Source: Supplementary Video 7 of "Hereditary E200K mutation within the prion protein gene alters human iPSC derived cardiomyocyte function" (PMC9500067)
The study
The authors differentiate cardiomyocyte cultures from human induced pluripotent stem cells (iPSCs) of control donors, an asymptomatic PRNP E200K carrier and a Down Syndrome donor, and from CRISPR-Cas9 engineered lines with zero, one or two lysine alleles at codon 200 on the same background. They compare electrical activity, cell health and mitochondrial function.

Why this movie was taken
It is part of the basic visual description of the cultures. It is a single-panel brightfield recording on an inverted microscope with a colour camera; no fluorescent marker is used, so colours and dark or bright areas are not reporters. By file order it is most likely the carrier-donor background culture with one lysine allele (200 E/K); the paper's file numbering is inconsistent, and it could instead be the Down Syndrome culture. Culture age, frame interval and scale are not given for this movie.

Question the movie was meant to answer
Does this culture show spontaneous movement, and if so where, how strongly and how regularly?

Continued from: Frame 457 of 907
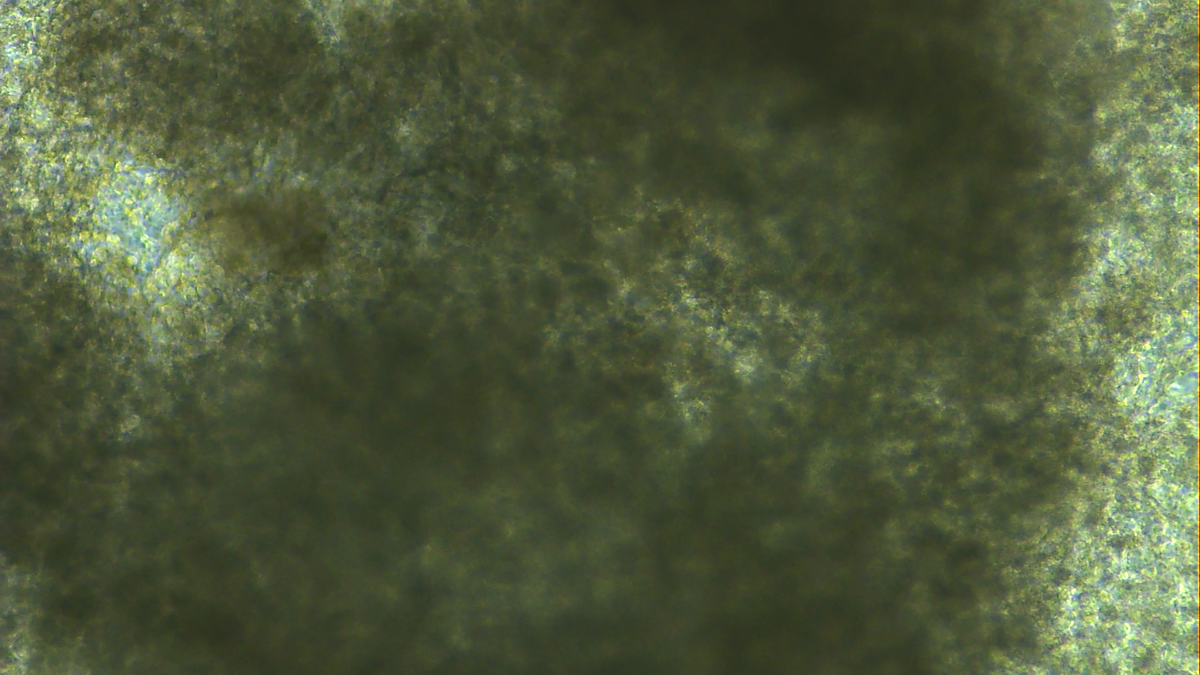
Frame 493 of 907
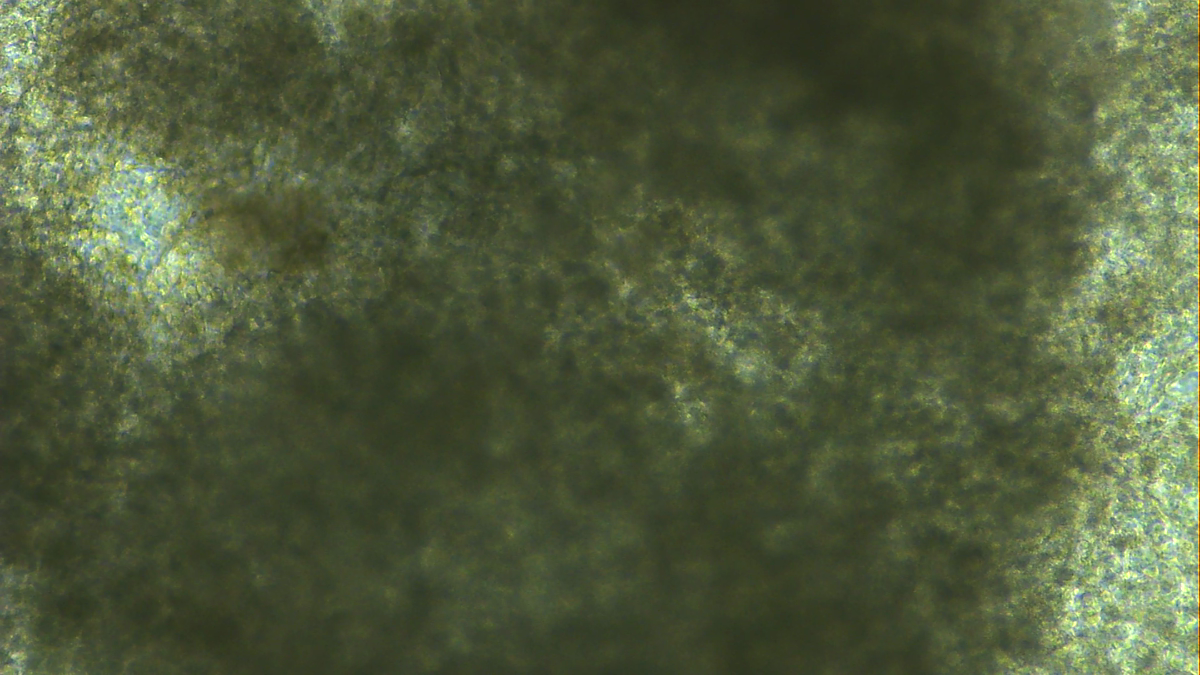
The muscle completes the contraction that was starting at frame 457, its fourteenth beat, and relaxes fully. The thin margin is strongly drawn in by 463, has recovered about two-thirds of its path by 469, is nearly home by 475, and is still from 481 to 493. The gap and clump are pulled the opposite way at 463, so both flanks again join the beat, and they trail slightly in release, keeping about two-fifths of their displacement at 469.

Shortening peaks near 462, 35 frames after the thirteenth beat, which supports the same steady pacemaker. Reach is similar to before. Relaxation appears about one frame quicker than in other beats, on both flanks at once, which more likely reflects a frame lost from the recording than faster calcium removal. At 493 the tissue is still fully at rest, 34–35 frames after this beat began, so the cycle may be slightly longer this time.

The mass is still soft at 469 and regains much of its detail by about 481, which again fits slow settling of the piled layers.

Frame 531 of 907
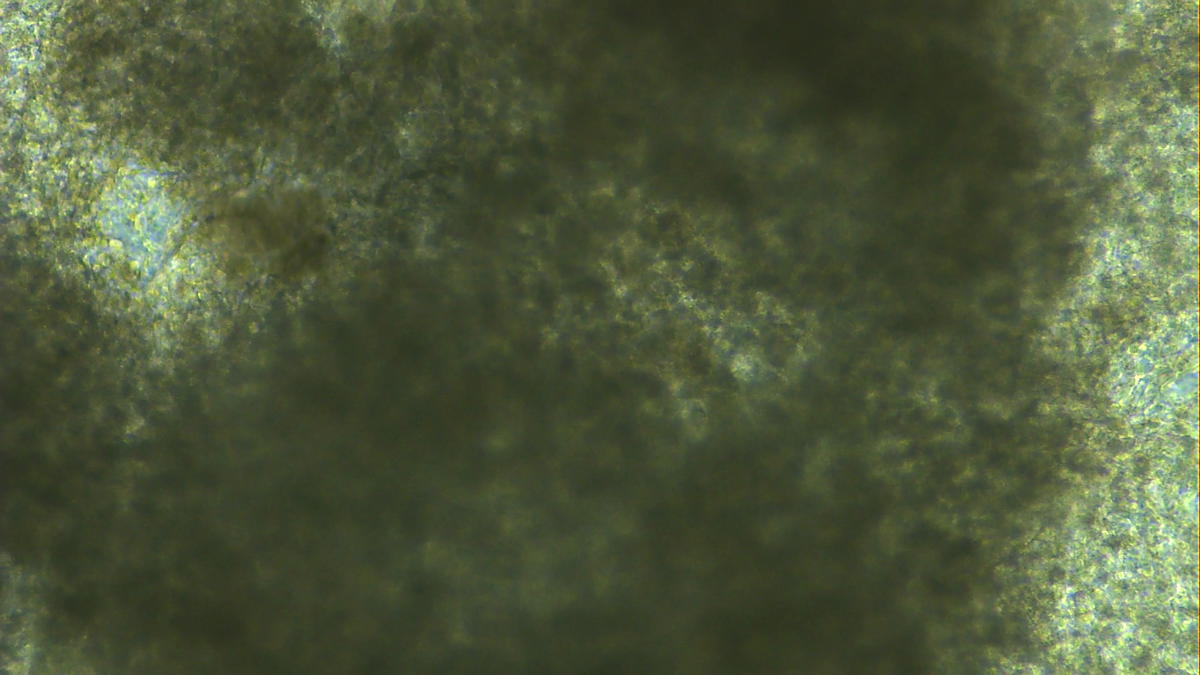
The muscle completes its fifteenth contraction and is starting another, at a slower pace than before. From rest at frame 493 the thin margin is strongly drawn in by 499, has recovered about half its path by 506, and is nearly home by 512, staying close to rest through 525. At 531 it has shifted inward again by about a quarter of its path and the mass is losing fine detail, which fits the onset of shortening.

This beat comes about 37–38 frames after the fourteenth, against 34–35 for most earlier intervals, and the next is starting about 35–36 frames after it. A strict 34-frame rhythm would put 531 nearer peak shortening. Slightly slower diastolic depolarisation could cause such a change, and cooling of the dish is another possibility, since hiPSC-cardiomyocytes beat more slowly at lower temperature (PMC10098744); neither is reported here.

At 499 both flanks converge with familiar reach. The mass again sharpens after its edge returns, by about 518.

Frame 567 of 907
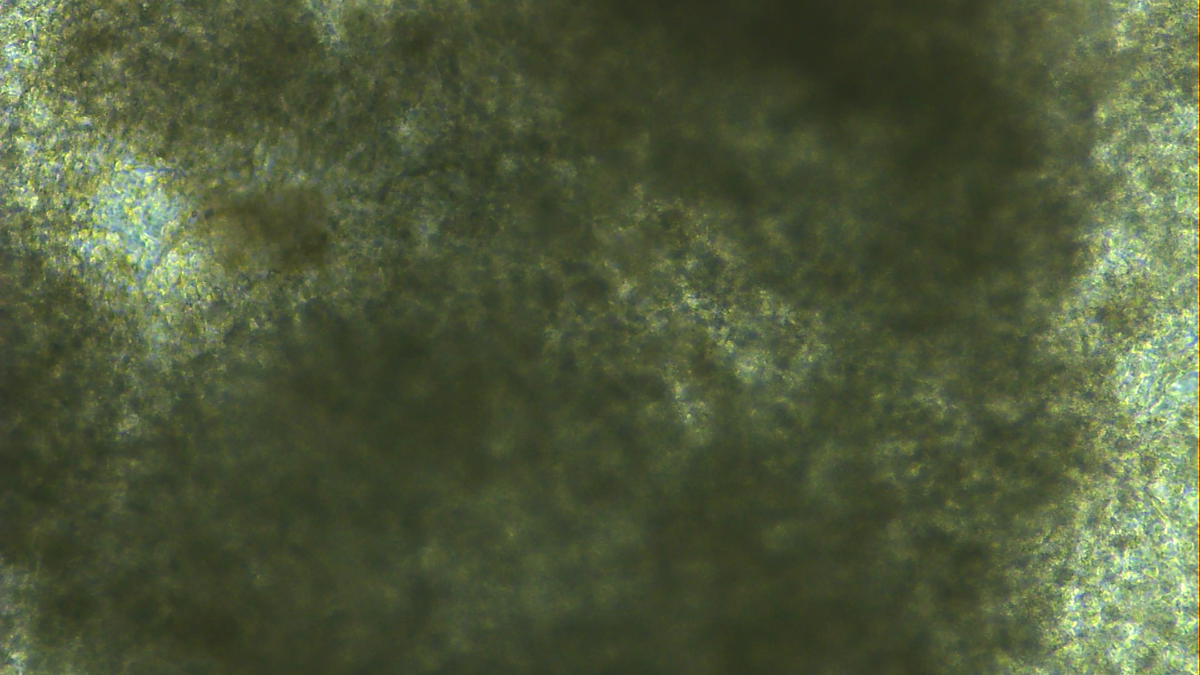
The muscle completes the contraction that was starting at frame 531, its sixteenth, and then relaxes fully. The thin margin is strongly drawn in at 537, has recovered most of its path by 543, is nearly home by about 549 and stays near rest through 567. The gap and clump move the opposite way at 537, so both flanks join with familiar reach and no visible loss of force.

The slower pace suggested earlier is holding. Similar recovery stages at 469, just after 506, and 543 imply about 36–37 frames per beat across two cycles, and the continued rest at 567 agrees. Slightly slower diastolic depolarisation in the pacemaker is a plausible cause, though brightfield cannot show it. The rhythm is still orderly, with no sign of a missed or extra beat here.

The mass regains its fine detail by about 555–561, again after its edge returns, repeating the slow settling of the piled layers.

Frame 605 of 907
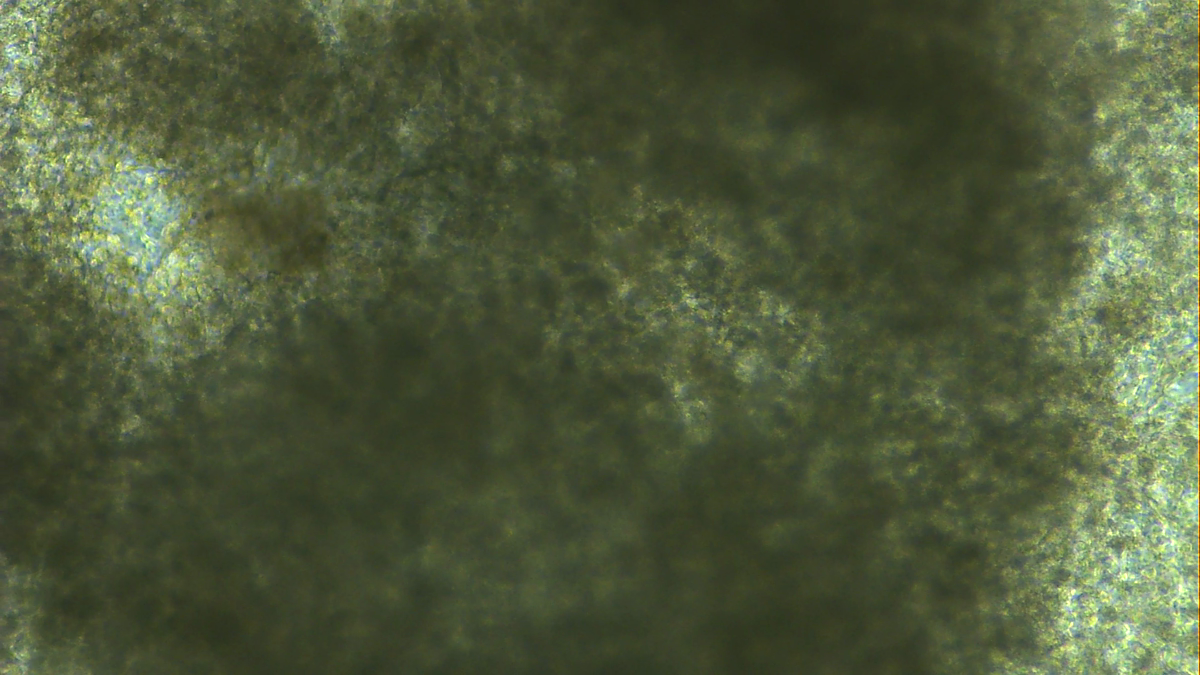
The muscle contracts once more, its seventeenth beat, relaxes fully and is just starting the next; its slower pace persists. From rest at frame 567, the thin margin is strongly drawn in by 573, about half recovered at 580, nearly home by 586 and still from about 592 to 603. The gap and clump move the opposite way at 573, so both flanks again shorten together with familiar reach.

This beat comes about 38 frames after the sixteenth, and the half-recovered stage at 580 matches frame 506, giving about 37 frames per beat over two cycles, against about 34–35 early in the recording. At 605 both flanks have just begun to move inward, so the following cycle is shorter, about 36 frames. Recovery takes no visibly longer than before, so the extra time probably lies in diastole, as slower pacemaker depolarisation would produce; cooling or changes in the medium could contribute, but neither is reported.

The mass is still soft at 586 and regains most of its detail by 592–599, again slightly after its edge. Nothing suggests a missed beat or failing force.

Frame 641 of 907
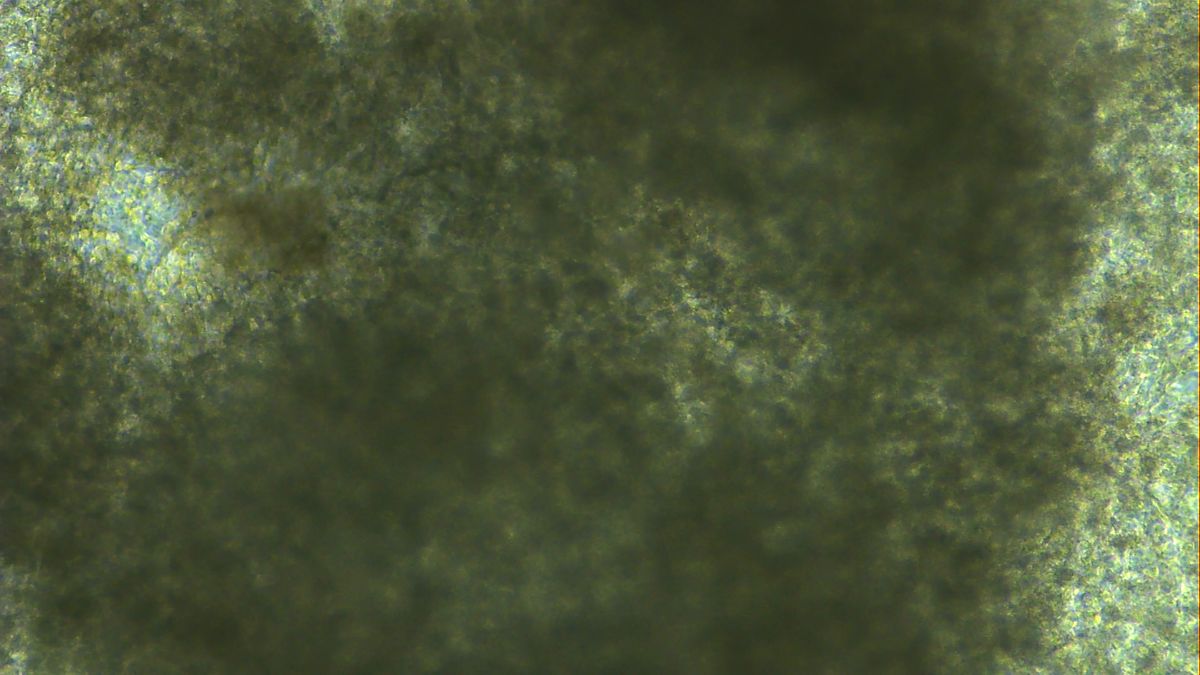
The muscle completes the contraction that was starting at frame 605, its eighteenth, and relaxes fully once more. The thin margin is strongly drawn in by 611, has recovered more than half its path by 617, is nearly home by 623 and settles over the next frames to full rest at 641. The gap and clump move the opposite way at 611 and return slightly after it, so both flanks still shorten together with familiar reach.

The recovery stage at 617 resembles that at 543, giving about 37 frames per beat over two cycles. The individual cycles are uneven, however: this beat follows its predecessor by about 36 frames, where the one before took about 38, and the two earlier ones 37–38 and 36. The slower pacemaker therefore fluctuates by about two frames, mostly in the length of diastole, while every contraction still reaches both flanks. Rest at 641 shows that the next cycle will also exceed 34 frames.

The mass is still soft at 617 and regains most of its detail between 623 and 629, again following its edge.

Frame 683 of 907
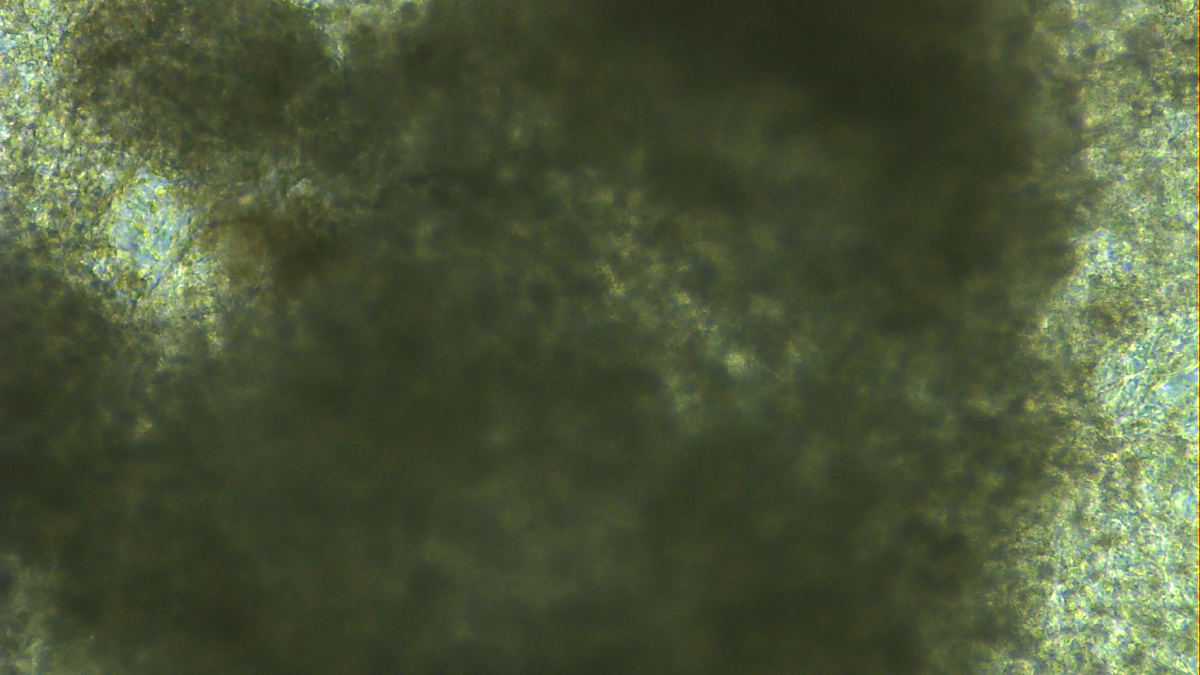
The muscle completes one contraction, relaxes fully and is already well into the next, its nineteenth and twentieth beats. From rest at frame 641, the thin margin is strongly drawn in by 648, about half recovered by 655, nearly home by 662 and still from 669 to 676. By 683 it has been pulled in most of the way, and the gap and clump again move the opposite way, so the twitch still reaches both flanks with undiminished reach.

The nineteenth beat follows the eighteenth by about 39 frames, the longest interval so far, and the twentieth follows it by about 36. The slower rhythm therefore keeps alternating between longer and shorter cycles around a mean of about 37, without losing a beat. Varying diastolic depolarisation in one pacemaker could do this, as could two nearby sites taking turns to lead; movement cannot tell them apart.

The mass is still soft at 655 and regains much of its detail between 662 and 669, again slightly after its edge, before the new contraction blurs it.

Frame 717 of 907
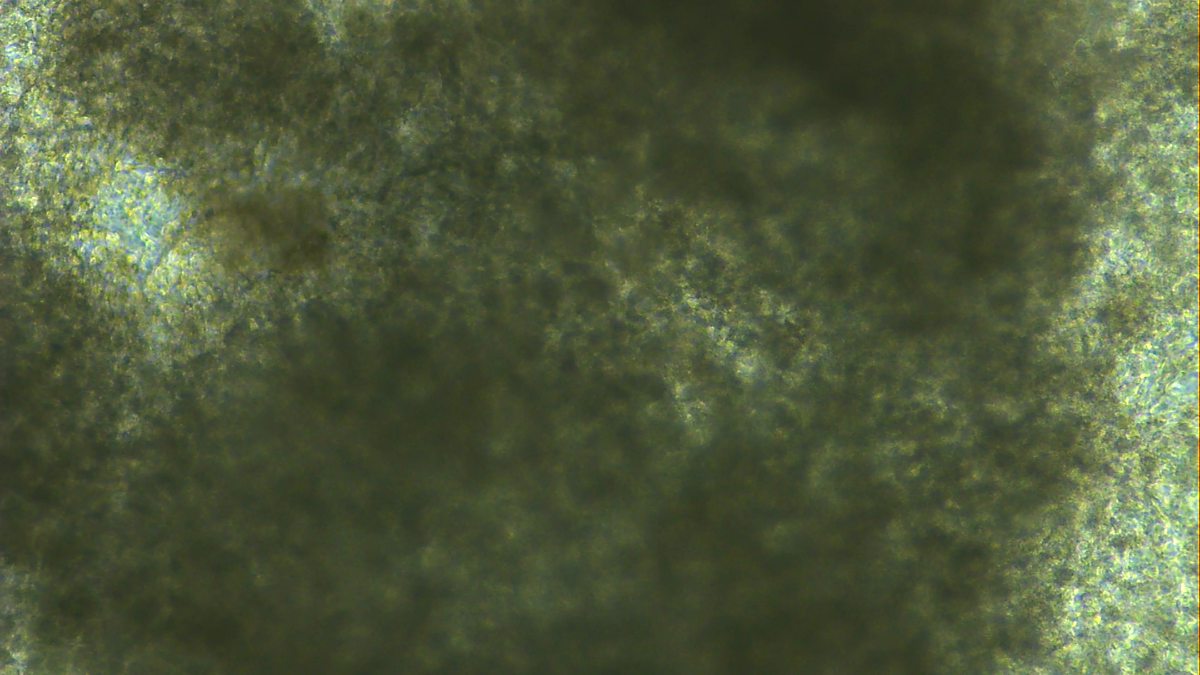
The muscle finishes the contraction under way at frame 683, its twentieth beat, and relaxes fully into another diastole. Shortening peaks near 685, and at 689 the thin margin is already easing outward. It is about three-quarters recovered at 694, nearly home by 700 and settles to full rest by 717.

The peak comes about 36 frames after the previous one, one of the shorter cycles of the slower rhythm. Rest at 717, 35–36 frames after this contraction began its rise, shows that the tissue has not returned to the faster early pace. One pacemaker with a slightly variable diastole explains both.

The gap and clump are most of the way home at 694, with about a third of their displacement left against a quarter at the thin margin. This flank therefore still releases a little late, although it shortens in time with the other. Slower recoil of thicker tissue or longer-lasting tension could cause that; the mass behaves similarly. The mass regains its detail between 700 and 711, again after its edge.

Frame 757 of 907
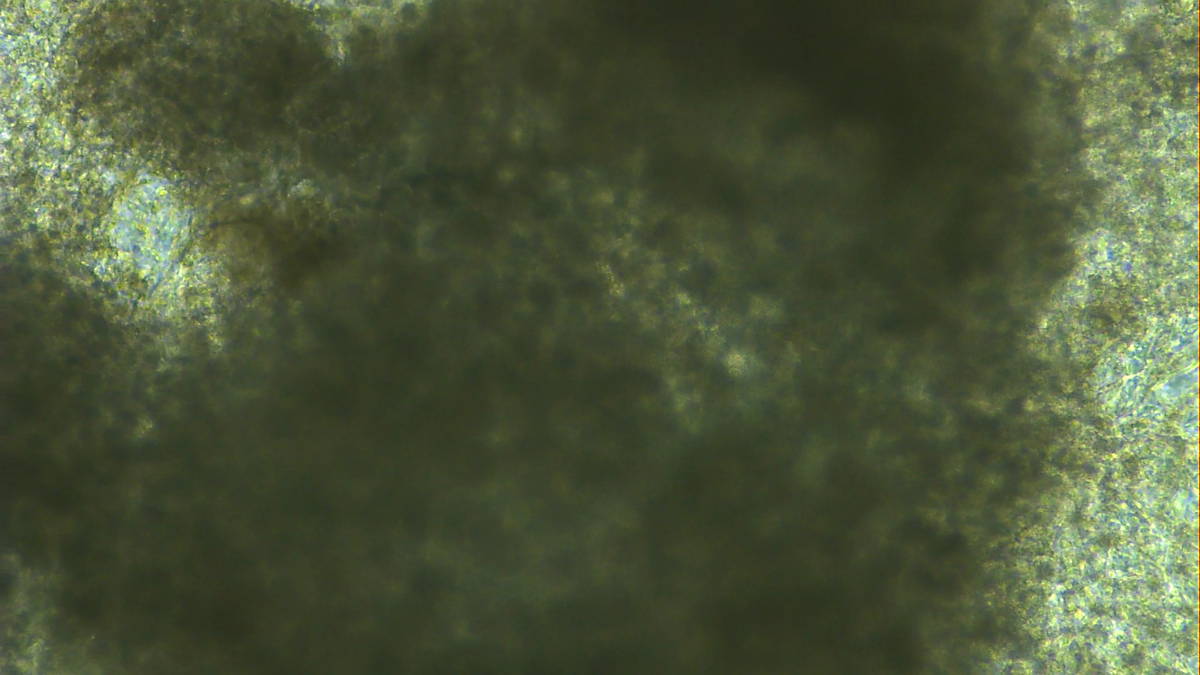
The muscle completes one contraction, relaxes fully and is well into another, its twenty-first and twenty-second beats. From rest at frame 717, the thin margin is strongly drawn in by 724, more than half recovered by 730, nearly home by 737 and still from 744 to 750. By 757 it is almost as far inward as at 724, and the gap and clump have again moved toward it, so both flanks still shorten with familiar reach.

The 33 frames between the two drawn-in states separate different phases of the twitch. The cycles themselves last about 38 and 36 frames, again a longer one followed by a shorter one, averaging 37. A single slower pacemaker with a slightly variable diastole still explains the rhythm. At 757 the gap and clump have covered nearly the same share of their path as the margin, so shortening is synchronous. At 730 they again keep somewhat more displacement than the margin, so the difference lies in release.

The mass is still soft at 730 and regains much of its detail between 737 and 744, again after its edge.

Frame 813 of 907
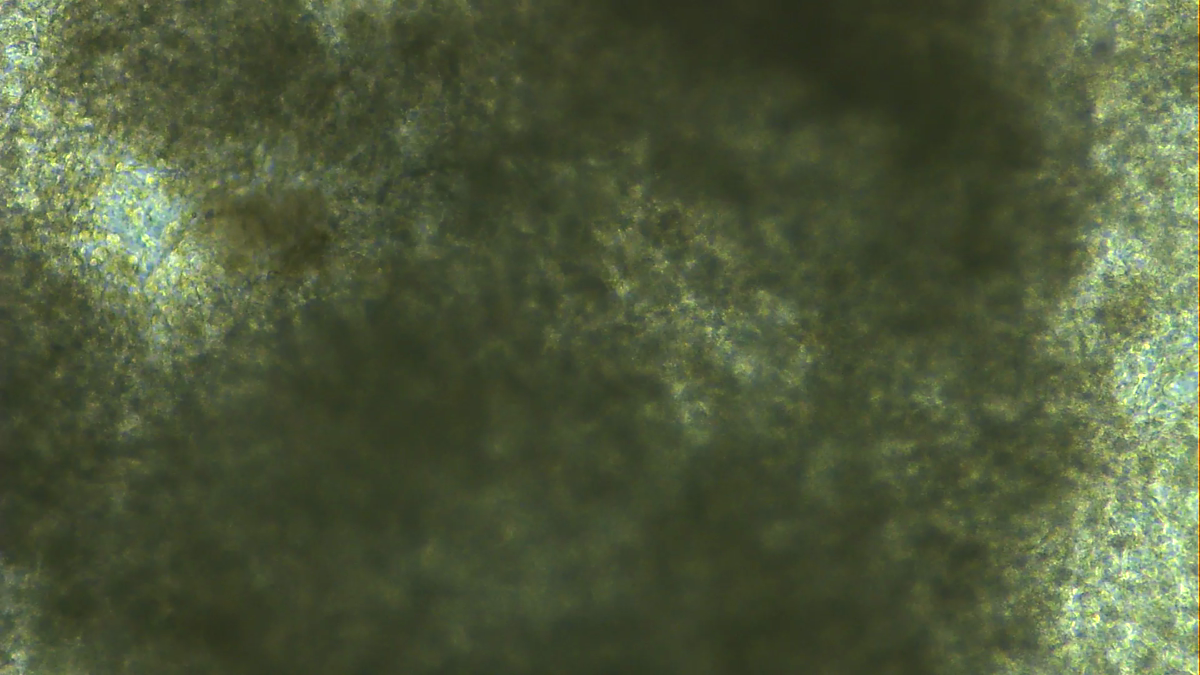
The muscle relaxes from the contraction under way at frame 757, contracts once more and returns to diastole; this is the twenty-third beat. The thin margin is at rest from about frame 779 to 787, about two-thirds of the way in by 792 and fully in near 795–796. It is about two-fifths recovered at 800, nearly home by 805 and close to rest by 809–813. Shortening within about five frames again outpaces release. The gap and clump move in step with the margin at 792 from the opposite flank, then trail in release, keeping three-quarters of their displacement at 800.

This beat follows the twenty-second by about 36 frames, close to the 36 before it, so the longer cycles of 38–39 frames have not recurred here. Slightly faster diastolic depolarisation would produce such a change, though one cycle is too few to call it a lasting shift.

Reach is undiminished. The mass is still soft at 800 and regains most of its detail by about 809, only slightly after its edge.

